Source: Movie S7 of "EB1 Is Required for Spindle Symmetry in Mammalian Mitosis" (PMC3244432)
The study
The authors microinject antibodies against EB1 (a protein that binds growing microtubule ends) or its partner APC, or a dominant-negative EB1 fragment, into living NRK-52E cells (normal rat kidney epithelium, which stay flat during mitosis). They then film the cells to test what these proteins do in mitosis.

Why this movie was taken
It is the control for the EB1 fragment, which was made as a GST fusion (GST-EB1-C84). Here the cell received GST protein alone, with fluorescent dextran as an injection marker. Cells were chosen in prophase, before nuclear envelope breakdown, and injected by hand. The protein dose for this cell is not stated. Single panel, greyscale phase contrast, no fluorescence channel; grey levels are not a molecular marker. Frames are 30 s apart; 207 frames, so about 103 min if none were dropped. No clock, scale bar or labels are visible in the first and last frames.

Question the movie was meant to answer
How do the chromosomes, cell shape and cell surface behave over time in a cell injected with the control protein?

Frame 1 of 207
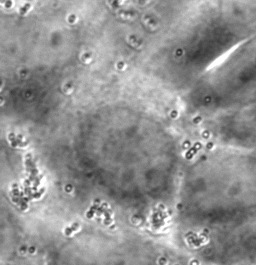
The subject is a rat kidney epithelial cell at the entry to mitosis, among flat neighbours. In this cell type, chromosomes condense in prophase, the nuclear envelope breaks down, and spindle microtubules capture and align the chromosomes before anaphase separates them and an actomyosin ring divides the cell. EB1 rides growing microtubule ends and recruits partners such as APC, so it could affect chromosome attachment, spindle positioning and astral microtubule contact with the cortex. This cell received GST alone, which should not compete for EB1's partners. Its behaviour therefore sets the baseline, including any effect of injection, against which the EB1 fragment can be judged.

The central cell is still flat and broad, with no rounding or blebbing. Its nucleus is still present as a large, mottled oval whose rim can be followed round most of its edge, against darker granular cytoplasm that is probably packed with organelles. Two denser bodies inside it, one near its upper centre and one at its lower right, resemble the dark nucleoli of neighbouring nuclei more than condensed chromosomes. The finer mottling may be condensing chromatin, but no chromosome can be resolved and no metaphase plate is visible. This fits the prophase selection. The small refractile spheres and clusters around the cell could be vesicles, lipid droplets or material on the cells; phase contrast cannot identify them.

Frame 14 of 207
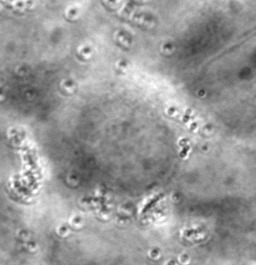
The cell remains in prophase after 6.5 minutes. Its nucleus is still a mottled oval with a thin rim, and the two nucleolus-like bodies remain, so the envelope has probably not broken down and there are no chromosomes in the cytoplasm to align. Darker granular cytoplasm, probably organelles, stays packed around the nucleus, especially at the lower left. Chromatin may be condensing in the fine mottling, but focus softens during these minutes and single chromosomes cannot be resolved.

The cell margin may be starting to draw in. Refractile spheres along its right and lower sides move gradually toward the cell centre, while those above and to the left shift less, and the zone on its upper right becomes brighter. Loosening of adhesions and cortical actomyosin tension, which drive mitotic rounding in other cells, would fit, although focus drift probably adds to the brightness change. The surface shows no blebs, so any shape change is mild.

The dark bar forming in the cluster just below the cell's centre is rearranging refractile material outside the nuclear region, not a metaphase plate. The bright slit between neighbours at the upper right thins to a line, probably a gap closing or an edge flattening.

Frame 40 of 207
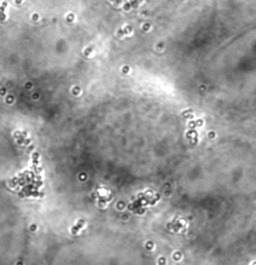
The cell is still in prophase at 19.5 minutes, with its chromatin condensing inside an intact nucleus. From about 8.5 minutes the nucleus stands out again as a rounded body against darker cytoplasm, and by now its interior mottling is coarser, with short dark flecks, as condensing chromatin would look. Its rim remains continuous and it keeps its size and place, so the envelope has probably not opened. The nucleolus-like body near the upper centre loses its sharp outline from about 15 minutes, while the one on the lower right persists. That could mean one nucleolus is dispersing first, or only that condensing chromatin now hides it.

The earlier hint of rounding does not hold up, because the refractile spheres along the cell's right side now drift outward. The cell stays flat, without blebs. Spheres at its lower side resolve into a loose, shifting cluster, supporting the view that the dark bar was not chromosomes. So far the injected GST has produced no obvious surface disturbance, though progress through early mitosis is unhurried.

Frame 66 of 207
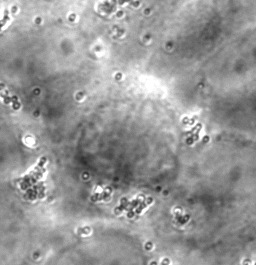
The cell reaches the end of prophase: its nucleolus disperses and its nucleus is close to breaking down at 32.5 minutes, without a metaphase plate. Until roughly 26 minutes the nucleus stays round and distinct, with dark flecks and short strands that fit condensing chromatin. The round dark body on its right side, which resembles the nucleoli in neighbouring nuclei, pales from about 27 minutes and is lost by about 31, while a neighbour's nucleolus stays just as dark, so focus alone does not explain it. Mitotic kinases shut down ribosomal RNA synthesis as the nucleolus disassembles, and in chicken cells nucleolar proteins leave chromatin before the envelope breaks down (PMC8823707).

Over the last few minutes the lower part of the nuclear area fills with darker, streaky texture. Condensed chromosomes or the first mixing of cytoplasm with nucleoplasm would explain this. The rim can nevertheless still be followed, including a thin curved edge on the lower right that is probably the nuclear boundary, so breakdown is not complete. The cell remains flat and free of blebs.

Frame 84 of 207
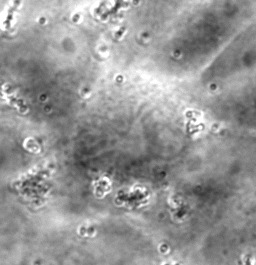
The cell has probably entered prometaphase: its nuclear rim, still present at about 34.5 minutes, is lost over the next two minutes or so, releasing the chromosomes into the cytoplasm. Short dark rods and streaks then spread through the cell's middle and keep changing orientation, as condensed chromosomes would when microtubules capture and pull on them. The loss of the rim and the lasting disorder of the rods together make envelope breakdown near 35 minutes likely, although mitochondria could produce similar streaks.

From about 38 minutes a paler zone opens in the middle of the cell, and by 41.5 minutes many rods around it point toward it, with faint curved striations above and darker granular material along the lower side. An early spindle that excludes organelles and holds chromosomes around it would fit, but poles cannot be identified and no metaphase plate is visible.

The dark line now running down from the right-hand refractile cluster is probably the border with the neighbouring cell, because it lies outside the vanished nuclear edge. The cell remains flat, without blebs.

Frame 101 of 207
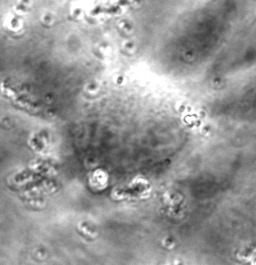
The cell is drawing in its margin and probably thickening, the modest rounding a flat NRK-52E cell can manage, while its chromosomes remain unaligned at 50 minutes. Its body becomes a darker, more compact mass, its lower right border sharpens into a curved edge, and its right and lower refractile clusters shift toward the centre. The bright halo along its upper right side fits a taller cell edge; it has been spreading gradually since about 35 minutes, soon after the envelope was lost, although focus drift probably adds to it. Adhesion loss and cortical actomyosin tension are the likely cause, and taller walls would give the spindle more room.

Inside, short dark rods keep shifting, and several stand side by side on the left by the end. These may be chromosomes being pulled by microtubules, but no plate forms. The pale zone in the middle loses its outline after about 45 minutes, so it cannot be followed as a spindle. The surface stays smooth, without clear blebs, so GST alone has not disturbed it.

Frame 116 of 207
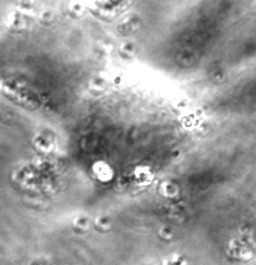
The cell keeps drawing in and probably thickening as it continues through what is probably prometaphase, still without a clear metaphase plate at 57.5 minutes. The lower margin leads: the refractile spheres there ride steadily inward, and a ringed sphere at the lower left is carried further over the cell body, while the right-hand cluster barely moves. The body becomes darker and more compact, and the halo along its upper right side widens, which fits a taller edge. Cortical tension with partial loss of adhesion would explain this, and the gradual progress supports real rounding over focus drift alone, although the spheres' own brightness changes show that focus also matters.

Inside, short dark rods keep changing. Around 55 to 56 minutes some border a paler central patch, but this arrangement loosens by the end. Chromosomes being moved by spindle microtubules could produce this, but no stable alignment or separation is visible. The cell margin shows no clear blebs; the bright two-lobed body beside it comes from a sphere already present.

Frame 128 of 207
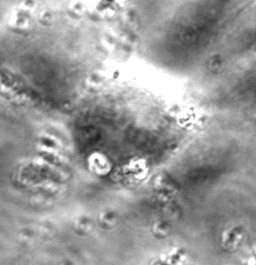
The cell's chromosomes are probably gathering toward alignment at 63.5 minutes. From about 60 minutes short dark rods, which had been scattered, come to lie side by side in a loose oblique row across the middle of the cell, with paler cytoplasm on its upper right. In phase contrast, chromosomes congressing to the spindle equator would look like this. The row is uneven and darker material remains to its left, so it may be late prometaphase or a loosely formed metaphase plate, and the spindle poles cannot be seen. The alternative is that organelles pushed aside by the spindle form part of it. There are no separated chromosome sets and no cleavage furrow.

The cell stays compact and probably thick. Its left and lower right borders stand out more sharply, and the spheres on its lower margin keep riding slowly upward, while the flat neighbour below moves little. Sustained cortical tension would fit. The ringed dark spot on the left dissolves into a diffuse patch, so it was probably cytoplasmic material and not a chromosome. The surface shows no clear blebs after more than an hour with GST.

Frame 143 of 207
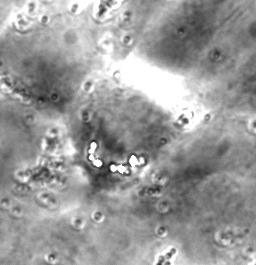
The cell has probably entered anaphase: its dark central material parts near 66 minutes, and two dark bands draw away from each other to leave a pale region between them by 71 minutes. One band sweeps from the cell's middle to the lower left within about five minutes and ends as a streaky, oblique bar. Its partner, fainter and broken up, moves the shorter way toward the right end. Sister chromosomes pulled to opposite spindle poles would give this opening wedge, and faint streaks across the pale region would fit spindle fibres or trailing chromosome arms. Focus sharpens across the whole sheet from about 68 minutes and makes the bands clearer, but the gap had already begun to open. Organelles driven apart by the spindle could look similar, since phase contrast does not identify chromatin, so this is the likeliest reading and not a proof.

No furrow is visible yet. The ringed sphere and neighbouring cluster on the lower margin now resolve into chains of small refractile granules, correcting their earlier reading as single bodies. They shine while most granules in the flat neighbours show dark centres, which would fit a thickened cell. The broad halo persists and the surface shows no clear blebs.

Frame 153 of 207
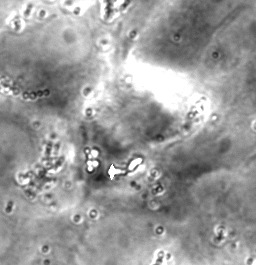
The cell is probably in late anaphase at 76 minutes, with its two dark zones held apart and the first sign of a furrow between them. The oblique band at the lower left stops moving and keeps its distance. Its counterpart near the right end darkens from about 73 minutes, and a pale, obliquely streaked region stays open between them. Chromosome sets that have reached opposite sides of the cell would behave this way; displaced organelles remain an alternative, because neither zone has the clean edges of a chromosome set.

From about 74 minutes the region between the zones brightens at the cell's upper left margin. This would fit the cortex starting to draw in at the equator, where the central spindle and actomyosin ring normally place a furrow, but it is still slight. The lower right border sharpens into a thin bright line at the same time, while the refractile cluster at its end stretches out and moves away from the cell centre, so the poles may be pushing outward. The granule chains regroup within minutes, as loosely attached or transported particles would. There is no clear blebbing.

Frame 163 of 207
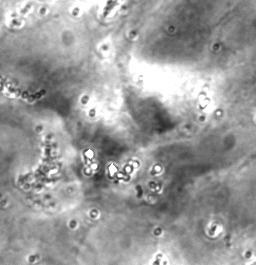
The cell is probably beginning cytokinesis at 81 minutes, with a furrow cutting in from its upper left side between the two dark domains. The bright area there widens and reaches steadily inward, and from about 78.5 minutes the right-hand domain gains an oblique inner boundary that is sharp by the end. An actomyosin ring pulling the cortex in at the equator would make such a bright, deepening notch, because a steep cell edge throws a phase halo. A fold on a contracting cell could look similar, but the notch comes about ten minutes after the dark bands separated and lies between them, where a furrow should form.

The right-hand domain keeps darkening and narrows into a compact wedge. Its darkest part lies along the outer side, away from the furrow, which fits a chromosome set near the pole of one future daughter, though no reforming nucleus can be recognised. The wedge's outer tip barely moves while the refractile cluster beyond it breaks up and shifts, so that end is no longer extending. No clear blebs appear.

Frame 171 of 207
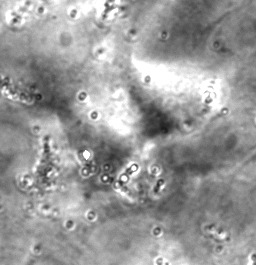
The furrow now closes in from both sides, so the cell is very probably in cytokinesis at 85 minutes. The pale notch on the upper side reaches its brightest and deepest. From about 82.5 minutes a second bright patch grows at the lower margin directly opposite, where the two domains meet the neighbouring cell. Only a narrow grey neck joins the domains between these patches. An actomyosin ring indenting the cortex on both sides would produce this pair of halos; a gap opening at the cell junction could contribute to the lower one.

The right-hand domain darkens and becomes a more compact wedge, and its inner boundary shifts away from the lower-left domain. A future daughter squeezed by the furrow becomes thicker and so darker in phase contrast. The lower-left domain stays more diffuse. Neither shows resolvable chromosomes or a reforming nucleus, so their identity as daughters rests on the earlier separation and on the two-sided furrow. The granule chains below the cell spread apart and regroup independently, so they are poor markers of cortex movement. The surface still shows no clear blebs.

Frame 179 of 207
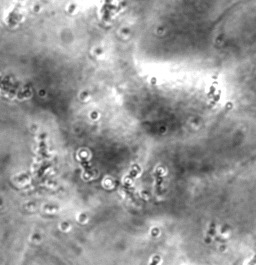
The right-hand domain relaxes from a compact wedge into a broader, rounded body by 89 minutes, as a daughter does when cortical tension falls and it begins to respread. It stays dense until about 85.5 minutes, then pales and widens toward its upper left. By about 88 minutes it has a smooth convex border against the pale area. The bright patches on either side of the constriction fade at the same time, and so does the halo along the upper right side. Lower, less steep cell edges would dim all three together, so the fading does not mean that the furrow has reopened: the two domains remain separate. A regressing furrow that leaves one cell with two lobes cannot be ruled out, because the neck itself is not resolved.

The lower patch thins into a pale line running down between the lower-left domain and the neighbouring cell, which reads better as a cell border. Neither domain shows a reforming nucleus. A short dark bar in the right-hand domain could be chromatin, though it sits beside a granule and has no visible partner. There is still no clear blebbing.

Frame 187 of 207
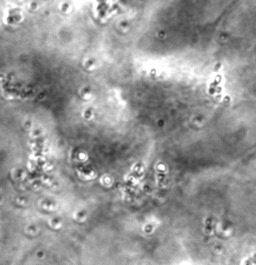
The right-hand domain keeps flattening and spreading at 93 minutes, as a daughter respreading after cytokinesis would. Its dense interior pales gradually into an even field of fine granules, and it widens upward as the halo along its upper right side narrows and dims, most clearly from about 90 minutes. Falling cortical tension and renewed adhesion would lower the cell edge and weaken that halo. Focus is nearly steady through these minutes, so a change in cell height is the likelier cause.

The short dark bar suggested as possible chromatin has dispersed while the granule beside it remains, so it was probably cytoplasmic texture. The lower-left domain stays dark and becomes coarsely mottled without a nuclear outline, so the two halves do not relax together. The pale area still separates the domains, with a bright, irregular streak along its right side that could be a fold or residual cell border. No midbody can be identified, so final separation of the daughters is not shown. The surface shows no clear blebs, so any late shape change after GST remains smooth.

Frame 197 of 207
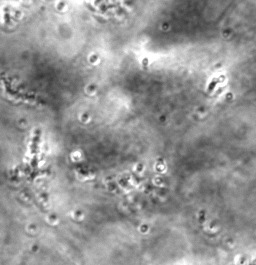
The right-hand domain goes on spreading and thinning at 98 minutes, as a daughter re-adhering after mitosis would. Its dark granular interior evens out and pales, leaving only a denser patch at its upper left. The halo along its upper side weakens over most of its length, while its brightest part narrows into a pointed patch at the upper left from about 95 minutes. A small sphere there moves outward with that corner, against the sideways drift of nearby spheres, so this edge is probably advancing locally while the rest has already lowered. The lower-left domain also starts to pale from about 96 minutes.

The bright streak bordering the pale central area becomes diffuse, and the pale line below it fades into grey, granular texture, as edges do when cells flatten against each other. A faint dark streak comes and goes from about 95 minutes where the pale area meets the right-hand domain. It could be a fold or a remnant of the constriction, but it is too indistinct to call a midbody. Neither domain shows a recognisable reforming nucleus, so the outcome of division cannot be followed further. The surface still shows no clear blebs after GST.

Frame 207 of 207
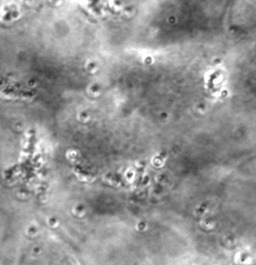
Both domains are settling back into a flat, interphase-like sheet at 103 minutes, the end of the recording. The lower-left domain now follows the right-hand one: its coarse, dark mottling gradually gives way to a fine, even grain, so the two look more alike. The bright point along the upper edge dims and flattens into a thin band, and the sphere beside it moves little further outward, so that edge is probably lowering rather than still advancing. Falling cortical tension and renewed adhesion in two respreading daughters would explain this.

The pale area between the domains shrinks. The dark streak beside it sharpens into a short curved mark with a bright point next to it around 101 to 102 minutes, and is still faintly present at the end. A remnant of the intercellular bridge or a fold at the new border would fit, but phase contrast does not tell them apart. The patch darkening below the granule chains lies beside the lower neighbour's nucleus, so it is probably that cell's cytoplasm.

No reforming nuclei are recognisable. After GST, the cell therefore shows mild, smooth contraction, probable chromosome separation, a two-sided furrow and respreading, without clear blebbing.

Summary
A rat kidney epithelial cell probably passes through mitosis and divides while remaining in its sheet. In known mitosis, chromosomes condense, the nuclear envelope breaks down, spindle microtubules align and separate the chromosomes, and cortical actomyosin first rounds and then cleaves the cell.

Here the nucleus keeps a continuous rim for more than half an hour. A nucleolus-like body fades between about 27 and 31 minutes, and the rim is lost at about 35 minutes. Shifting dark rods then fit condensed chromosomes in prometaphase, and the cell draws in smoothly as a halo spreads along one side, as a thicker cell would have. From about 60 minutes the rods form a loose row. Near 66 minutes the dark material parts, and by 71 minutes two bands lie apart with a pale region between them, which is probably anaphase. A bright notch deepens between them from about 74 minutes, and a second one opposite it from 82.5 minutes, as a two-sided cleavage furrow would produce. Both domains then flatten, the right-hand one first. Two respreading daughters are the likeliest reading; a furrow that later regressed is not excluded, because no bridge or daughter nucleus is resolved.

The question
The movie answers most of the question. Cell shape and surface are clearest: after GST the cell is flat (frames 1 and 84), compact and probably thicker (frame 128), furrowed from both sides (frame 171), then flat again (frame 207), with no clear blebbing throughout.

Chromosome behaviour is less sharp, because phase contrast does not mark chromatin. Frame 84 shows probable prometaphase chromosomes around a pale centre and frame 128 a loose row of rods. The dark bands separate from about 66 to 71 minutes (frames 133 to 143), roughly half an hour after the envelope is lost. The row is too uneven to judge how tight the metaphase plate was, and reforming nuclei are not seen. As a control, this single cell indicates that injection with GST need not cause blebbing or stop chromosome separation and furrowing; it cannot by itself show what the EB1 fragment does.

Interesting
The nucleolus-like body fades a few minutes before the nuclear rim disappears. Mitotic kinases may dismantle the nucleolus before the envelope opens; in chicken cells, nucleolar proteins leave chromatin in the earliest prophase (PMC8823707). I am fairly sure of the order, since a neighbour's nucleolus did not fade. Filming fluorescent fibrillarin with a nuclear import reporter would test it.

The right-hand domain pales about five minutes before the lower-left one. If they are daughters, they may differ in adhesion, neighbour contacts or cortical tension. I am fairly sure of the delay. Labelling chromatin and membrane, with paxillin for adhesions and a myosin II reporter, would test the cause, and more divisions would show whether the delay is common.

Granules on the lower margin ride inward as the cell contracts, then spread apart and regroup. They could be particles on the surface carried by cortical flow, or vesicles moved inside the cell. I am sure they move but unsure where they lie. Confocal imaging with a membrane dye and surface-bound beads would locate them, and inhibiting myosin II would test whether contraction drives them.

